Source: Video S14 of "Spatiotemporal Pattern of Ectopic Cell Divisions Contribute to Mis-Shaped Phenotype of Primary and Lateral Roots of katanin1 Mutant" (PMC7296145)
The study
The authors use long-term light-sheet microscopy of living Arabidopsis thaliana seedlings to compare cell divisions in roots of wild type (Col-0) and ktn1-2, a T-DNA null mutant lacking the p60 catalytic subunit of the microtubule-severing protein katanin.

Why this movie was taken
It follows one representative dividing cell in the central cylinder of a ktn1-2 primary root, in the region where the first lateral root primordium forms. A matching movie (Video S13) shows Col-0. The single green channel is GFP-TUA6, a tubulin marker that labels microtubules, including the arrays of dividing cells (preprophase band, spindle, phragmoplast). Single panel; printed clock 0 to 130 min, 27 frames, 5 min apart. Scale bar 10 µm. The paper does not state for this clip whether it is one optical section or a projection; the root axis is probably vertical, but this is not labelled.

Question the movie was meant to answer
How do the microtubules of a dividing cell change in position, shape and extent over time, in what orientation, and how fast, for comparison with Col-0?

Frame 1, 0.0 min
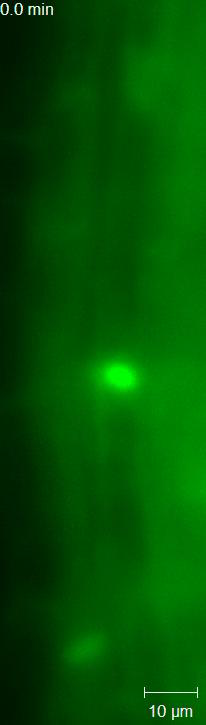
This is a cell in the central cylinder of a root, in a region about to build a lateral root primordium, and it is reorganising its microtubules to divide. In plant cells generally, a cortical preprophase band marks the future division site, a spindle separates the chromosomes, and a phragmoplast then guides vesicles to the growing cell plate. The phragmoplast expands outward by adding microtubules at its rim while older ones behind it disassemble. Katanin's p60 subunit severs microtubules, and in petiole epidermis its loss slows phragmoplast expansion (PMC5443160). In ktn1-2 that cutting is missing, so the movie tests how far, how fast and at what angle the array travels without it.

The cell is already in division: GFP-TUA6 is concentrated in one dense oval, about 7 µm across the file and 5 µm along it, while the surroundings show only diffuse tubulin signal. Because the oval is longer across the presumed root axis, and slightly tilted, its microtubules probably run across the file, as a late spindle or a phragmoplast just forming; no dark midline tells these apart. Either would place the new plate along the root. About 50 µm along the tissue, a fainter, more tilted tubulin body may be a second dividing cell, partly out of focus.

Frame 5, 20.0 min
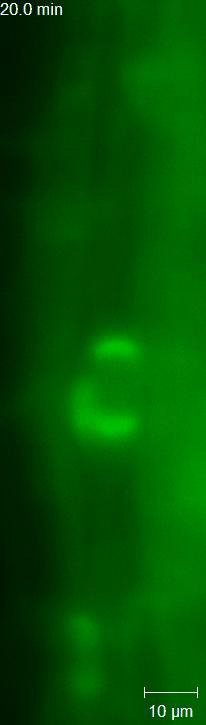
The phragmoplast is now expanding, and mostly along the root axis. The compact GFP-TUA6 body rounds up by 5 min, lengthens into a barrel by 10 and hollows into two bands by 15; from 5 min its outer extent grows steadily from about 7 to 19 µm, roughly 0.4 µm/min per edge. Loss of tubulin from the middle fits microtubules disassembling behind an advancing rim, so without katanin this clearing still happens. Separating spindle halves would look similar briefly, but they would be expected to part across the file here, not along it. The plate is therefore probably longitudinal, seen edge-on or nearly so, with each band formed by microtubules lying across it.

A second array appears beside it. A faint tubulin arc about 15 µm long lies along the adjacent file at 15 min, then shortens to about 10 µm and doubles in brightness by 20, when it overlaps one band to make a C. Part of a ring-shaped rim could look like this, but a rim should lengthen as the ring grows. The arc is more likely a mitotic array condensing in a neighbouring cell.

The fainter body farther down also splits into two lengthwise-separated foci, about 10 µm apart by 20 min, so it is probably dividing similarly.

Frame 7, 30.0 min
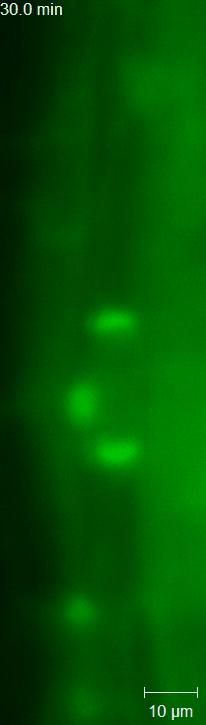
The phragmoplast keeps travelling along the presumed root axis at an almost constant speed. Its two GFP-TUA6 bands move from about 14 µm apart to 19 by 25 min and 25 by 30 min, or about 0.5 µm/min per edge. Each band remains about 7–8 µm across the file, with a cleared centre, so microtubule assembly at the leading edges and loss behind them appear balanced without katanin. Both bands already bow slightly forward, by about half a micron, so the outer ends of their microtubules probably trail the plate midline. Steady separation without a new midzone array further weakens the spindle reading and supports a longitudinal plate.

The side array comes clear of the lower band by 25 min as that band moves away. It stays in place, shortens from about 10 to 7 µm and brightens slightly, which fits a spindle or pre-spindle array condensing in the adjacent file and not a travelling rim. The lower neighbour's two foci, aligned with this array, separate from about 10 to 17 µm while the farther one dims, consistent with another longitudinal expansion.

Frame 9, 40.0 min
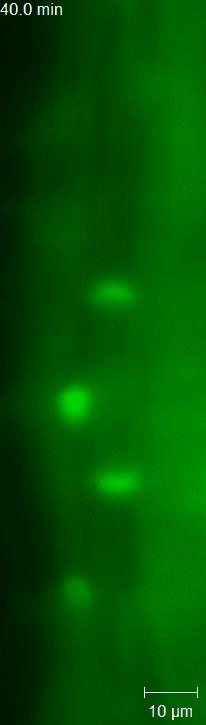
The longitudinal phragmoplast keeps expanding without slowing. Its two GFP-TUA6 bands move from about 25 µm apart to 30 at 35 min and 36 at 40 min, roughly 0.55 µm/min per edge, and their midpoint stays fixed. Both edges therefore advance equally and neither appears to have reached an end wall. Each band stays about 7–8 µm across the file with no tubulin trail, so assembly and clearing still keep pace without p60. Both bands bow forward, the upper more plainly by 40 min. In fixed p60-katanin mutant cells, expanding phragmoplasts take a "double-arrow" shape, with long, bent microtubules whose outer ends may stay attached to the nuclei (PMC7866812), and the bowing here may be a mild form of that.

The side array rounds up, brightens by about half and shifts about 1 µm away from the plate. Its condensing into one bright, compact body resembles the main cell at 0 min, so the adjacent cell is probably in late mitosis or just forming its phragmoplast. The lower neighbour's nearer focus advances about 3–4 µm toward this body and becomes cap-shaped. Its farther partner, last seen dimming within about 4 µm of the edge of the view, is no longer discernible, so it may have left the view or focus as easily as disassembled.

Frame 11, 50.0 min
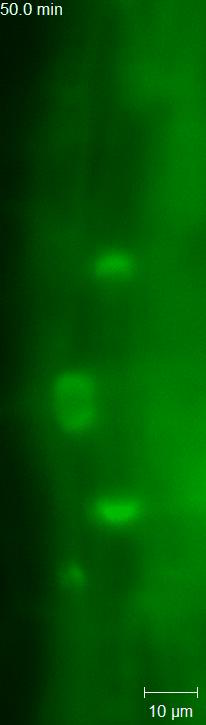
A second longitudinal division is now recognisable. The array in the adjacent file repeats the first phragmoplast's early sequence, widening to a filled block about 7–8 µm across at 45 min, then lengthening to about 11 µm and clearing in the middle by 50. Its GFP-TUA6 signal dims as it spreads, probably because a compact array is becoming a thinner ring. It now matches the first cell at 10 min, so it is about 40 min behind, and the compact body at 40 min was its late spindle or nascent phragmoplast.

The first phragmoplast still advances equally at both edges, its bands moving from about 36 µm apart to 41 and then 46, or roughly 0.5 µm/min per edge. Both bands remain bowed forward, supporting lagging outer microtubule ends. Neither edge stalls, so the end walls lie farther on.

The lower neighbour's focus moves about 3 µm more toward the new phragmoplast while shrinking and fading, consistent with disassembly as that edge finishes, or with drift out of focus.

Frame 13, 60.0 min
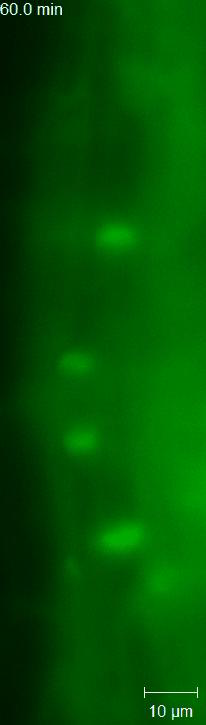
Both longitudinal phragmoplasts are expanding, and the younger one now clearly repeats the older one's sequence. In the adjacent file, its cleared block resolves into two separate GFP-TUA6 bands, about 7 µm apart at 50 min, 10–11 at 55 and 14 at 60. This is roughly 0.35–0.4 µm/min per edge, close to the first array's early rate, so assembly at the rim and clearing behind it work similarly in both cells without p60.

The first phragmoplast reaches about 56 µm, still at 0.5 µm/min per edge, with neither edge slowing. Its lower band becomes tilted by 60 min, the side facing the younger array leading. The plate edge may be veering slightly, or microtubules on one side may be lagging; the upper band stays nearly transverse.

The lower neighbour's focus nearly disappears while advancing only about 1–2 µm. Slowing and shrinking together favour terminal disassembly, probably near an end wall, though focal drift remains possible. A diffuse tubulin patch beside the first cell's lower edge is too blurred to identify.

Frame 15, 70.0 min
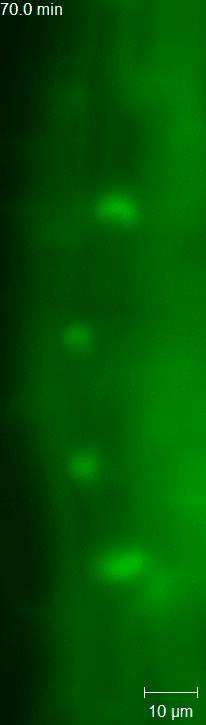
The younger phragmoplast has sped up to match the older one, and its GFP-TUA6 bands move from about 14 µm apart to 19 and then 24 around a fixed midpoint. These steps nearly duplicate the older array's 20–30 min interval, so its lag is about 40 min. Both cells pass from slow initial growth to roughly 0.5 µm/min per edge, an acceleration that therefore doesn't require p60. The younger bands shrink from about 6–7 to 5–6 µm across the file and become rounder by 70 min, without steady dimming: the upper band's peak signal holds, and the lower one's rises and then falls back. Narrowing at held brightness suggests that the microtubules are shortening, more than that the rim is leaving focus.

The older plate now spans about 67 µm with no sustained slowing. Its upper band bows forward more again and its lower band stays tilted, yet both keep pace, so neither distortion stops expansion.

The lower neighbour's focus is gone, supporting completed disassembly. If it ended at a wall shared with the younger cell, that array's lower edge has less than about 20 µm left.

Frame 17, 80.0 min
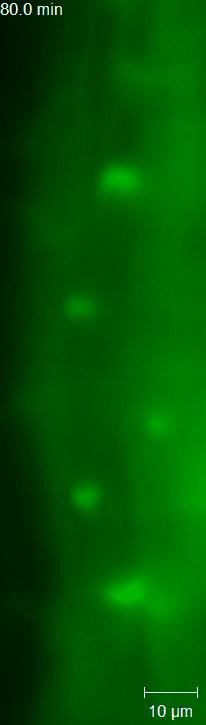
Both longitudinal phragmoplasts keep expanding, and neither shows a clear sign of reaching an end wall. In the older cell, the GFP-TUA6 bands move from about 67 µm apart to 73 and then 78, roughly 0.5 µm/min per edge. The second step is slightly shorter, too little to call slowing. The upper band stays bowed, its outer microtubule ends still trailing, while the lower stays tilted.

The younger bands separate from about 24 µm to 30 and 36, keeping the 40-min lag. Its lower edge has up to about 13–14 µm left if the shared-wall guess holds. Its bands have not rounded up further or faded away, which weakens the idea that the rim is leaving focus.

On the older cell's other side, a compact tubulin focus appears by 75 min and brightens without moving, possibly a new mitotic array. The diffuse patch beside the lower band sharpens briefly at 75 min and blurs again, drifting only about 2 µm. It does not travel at the pace of a phragmoplast edge, so it may be another mitotic array, lying largely out of focus. Whether these two belong to one cell is unclear.

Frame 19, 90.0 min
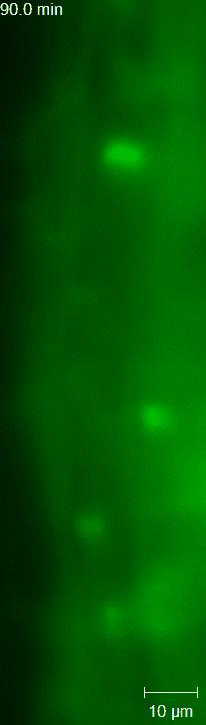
The two phragmoplasts are becoming asymmetric, each probably finishing at one edge while the opposite edge continues. In the younger cell, the upper GFP-TUA6 band slows to about 1.5 µm by 85 min, then nearly vanishes by 90 within a micron of that position. Slowing and fading together favour terminal disassembly, probably near an end wall, so microtubule loss at this edge does not require p60. The lower band still advances almost 3 µm per step while dimming; the proposed shared wall is now perhaps 8–9 µm ahead.

The older bands separate from about 77 µm to 82 and 87. The upper stays about 8 µm across the file and brightens, whereas the lower narrows to roughly 3–4 µm and fades, retaining its leading side. Because the lower band still advances, disassembly may be starting, or the rim may be leaving focus.

The compact array on the older cell's other side brightens, moving only about 1 µm, consistent with mitosis or an early phragmoplast. The nearby diffuse patch broadens and remains unidentifiable.

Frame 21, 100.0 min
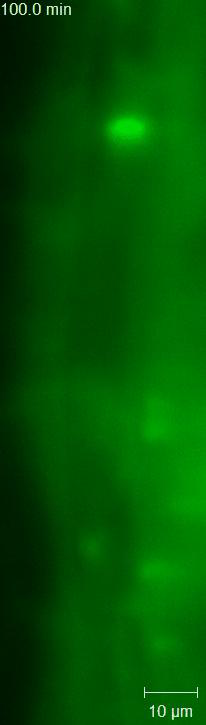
The older phragmoplast has become one-sided: its lower GFP-TUA6 band, already narrowing and fading, is gone by 95 min, while the upper band still advances about 2.5 µm per step, unslowed and brighter. The lower edge never visibly slowed, so it may have reached its wall between frames, or left focus. Freed tubulin could feed the remaining edge, but the younger cell's remaining edge dims after losing its partner, so better focus is an at least equally good explanation. The upper band also straightens, its bow nearly gone, so its outer microtubule ends have caught up or shortened.

The younger cell's remaining edge slows from almost 3 to about 2 µm per step as it dims, suggesting that it too is finishing.

The diffuse patch beside the older plate resolves into two foci in line with the axis, about 10 µm apart at 95 min and 13–14 at 100. It is therefore probably another longitudinal phragmoplast, separating at the early rate of the others. The compact array nearby lengthens along the axis to 8–9 µm and dims, favouring early phragmoplast expansion there as well.

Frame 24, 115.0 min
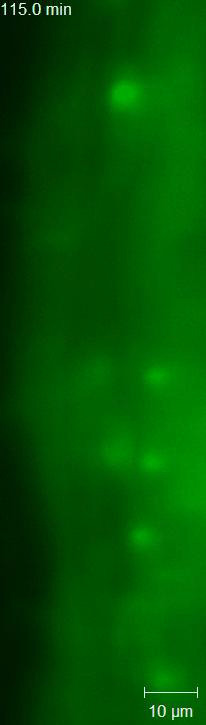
The older phragmoplast's last edge is probably starting to wind down. Its upper GFP-TUA6 band narrows from about 7.5 to 6 µm across the file and dims while still advancing, by about 2.3 µm per step and then 2. The lower band narrowed similarly before vanishing, so these microtubules are probably shortening as disassembly outpaces assembly, though focal drift could contribute. If the lower edge stopped where last seen, this one plate has been laid over almost 100 µm.

The younger cell's edge moves only about 1 µm by 105 min and is gone by 110. Slowing before loss supports completed disassembly without p60. It ends within about 2 µm, along the axis, of where the lower neighbour's edge vanished, as expected if both plates meet one shared end wall, and this smaller plate spans only about 50 µm.

Beside the older plate, the two-focus array widens from about 14 to 27 µm, and the compact array splits into bands 8, then 12 and 16 µm apart. These are now clearly two more longitudinal phragmoplasts, repeating the familiar early rates. Their facing edges are about 14 µm apart; whether a wall lies between is unclear. Another blurred tubulin patch beside the upper one shifts irregularly and remains unidentifiable.

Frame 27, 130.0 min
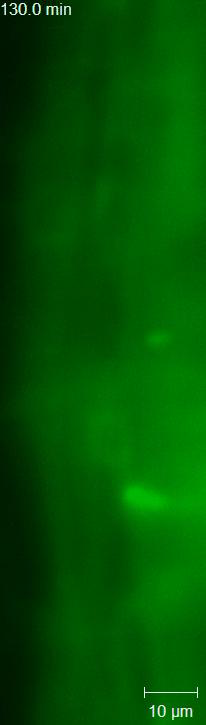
The older cell has probably finished its plate. Its last GFP-TUA6 edge shrinks and advances only about 1 µm by 120 min, then is gone at 125 but for a faint trace. Slowing before loss again favours terminal disassembly, which therefore doesn't require p60. The longitudinal plate was laid over roughly 100 µm in about 2 h. A thin tubulin streak along the axis appears at 125 min about 20 µm behind the last edge and fades by 130; it lies away from any edge and may be a transient microtubule bundle in this or an overlying cell.

The upper of the two newer phragmoplasts keeps expanding, its bands moving from about 16 µm apart to 20, 26 and 30. The lower one loses sight of its far edge by 125 min, close to the limit of the view, while its near edge still advances 2–3 µm per step. The facing edges close from 14 µm to 9 and 4, then lie side by side, apparently just past each other. No transverse wall stopped them, so the cells probably have overlapping ends or occupy neighbouring files or depths. Their blurred signals give no evidence of fusion. The nearby diffuse patch fades, still unidentified.

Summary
In plant cells, a phragmoplast builds the new wall by adding microtubules at its rim and disassembling those behind, guiding vesicles to the growing plate. Here it works without katanin's p60 subunit. The main cell starts at 0 min with one compact GFP-TUA6 array, a late spindle or nascent phragmoplast. It hollows by 15 min into two bands that separate along the presumed root axis, reaching about 36 µm apart at 40 min, 67 at 70 and 87 at 90. The plate is therefore probably longitudinal. The lower edge disappears by 95 min; the upper keeps advancing, then shrinks, slows and is gone by 125 min, so this plate spans roughly 100 µm.

A neighbouring cell condenses a mitotic array from about 15 min and repeats the sequence about 40 min later, its edges gone by about 90 and 110 min after a plate of only 50 µm. An array farther down fades by 70 min, ending close to where the neighbour's plate later stops, probably at a shared end wall. Two more longitudinal phragmoplasts emerge beside the main cell from about 75–95 min, and edges of both still persist at 130. Division here is thus local and staggered, not synchronous.

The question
Position, extent and speed in ktn1-2 are clear between 15 and 90 min: two edges leave a fixed midpoint along the presumed root axis, at about 0.4 µm/min each at first, then 0.5–0.55. Bands stay about 7–8 µm across the file, are usually bowed forward by up to 0.7 µm until about 90 min, and tilt at times (lower, 60–80 min). The 0, 40, 70 and 90 min frames show the main course. In Video S13, the Col-0 cell also divides longitudinally and also loses one edge about half an hour before the other, but its edges advance about 0.66 µm/min, its bands are 6–7 µm across and little bowed, and it lays nearly 120 µm in about the same time. The ktn1-2 cell is thus about a fifth slower, with probably longer, bent microtubules. This agrees with slower expansion in ktn1-2 petiole epidermis (PMC5443160) and bent phragmoplasts in other p60 mutants (PMC7866812), but it compares one cell with one. A definite preprophase band or metaphase spindle is not seen, plate tilt in depth is unresolved, and focus drift could affect endings.

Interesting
First, edge speed stays near 0.5 µm/min while the main plate grows from about 20 to 87 µm, neighbours run at similar rates, and the Col-0 edges are just as steady at their higher speed. Each edge probably turns over locally, whatever the plate's length, and katanin sets the pace more than the pattern. I'm fairly confident of the rate, less of the cause; photobleaching GFP-TUA6 at one edge and tracking EB1 would test it.

Second, after the lower edge weakens, the upper one brightens (90–100 min) without speeding up. Freed tubulin might feed it, but the younger cell's surviving edge dims after losing its partner, and so does the Col-0 one, so better focus is likelier. Three-dimensional intensity measurements, or laser ablation of one edge, would separate them.

Third, two late phragmoplasts approach until their facing edges lie side by side (115–130 min). They probably belong to overlapping cells, but might share one multinucleate cell. I favour overlap, because cytokinesis was never seen to abort in ktn1-2 petiole cells (PMC5443160); membrane and nuclear markers imaged in depth would decide, and would also identify the cell types.

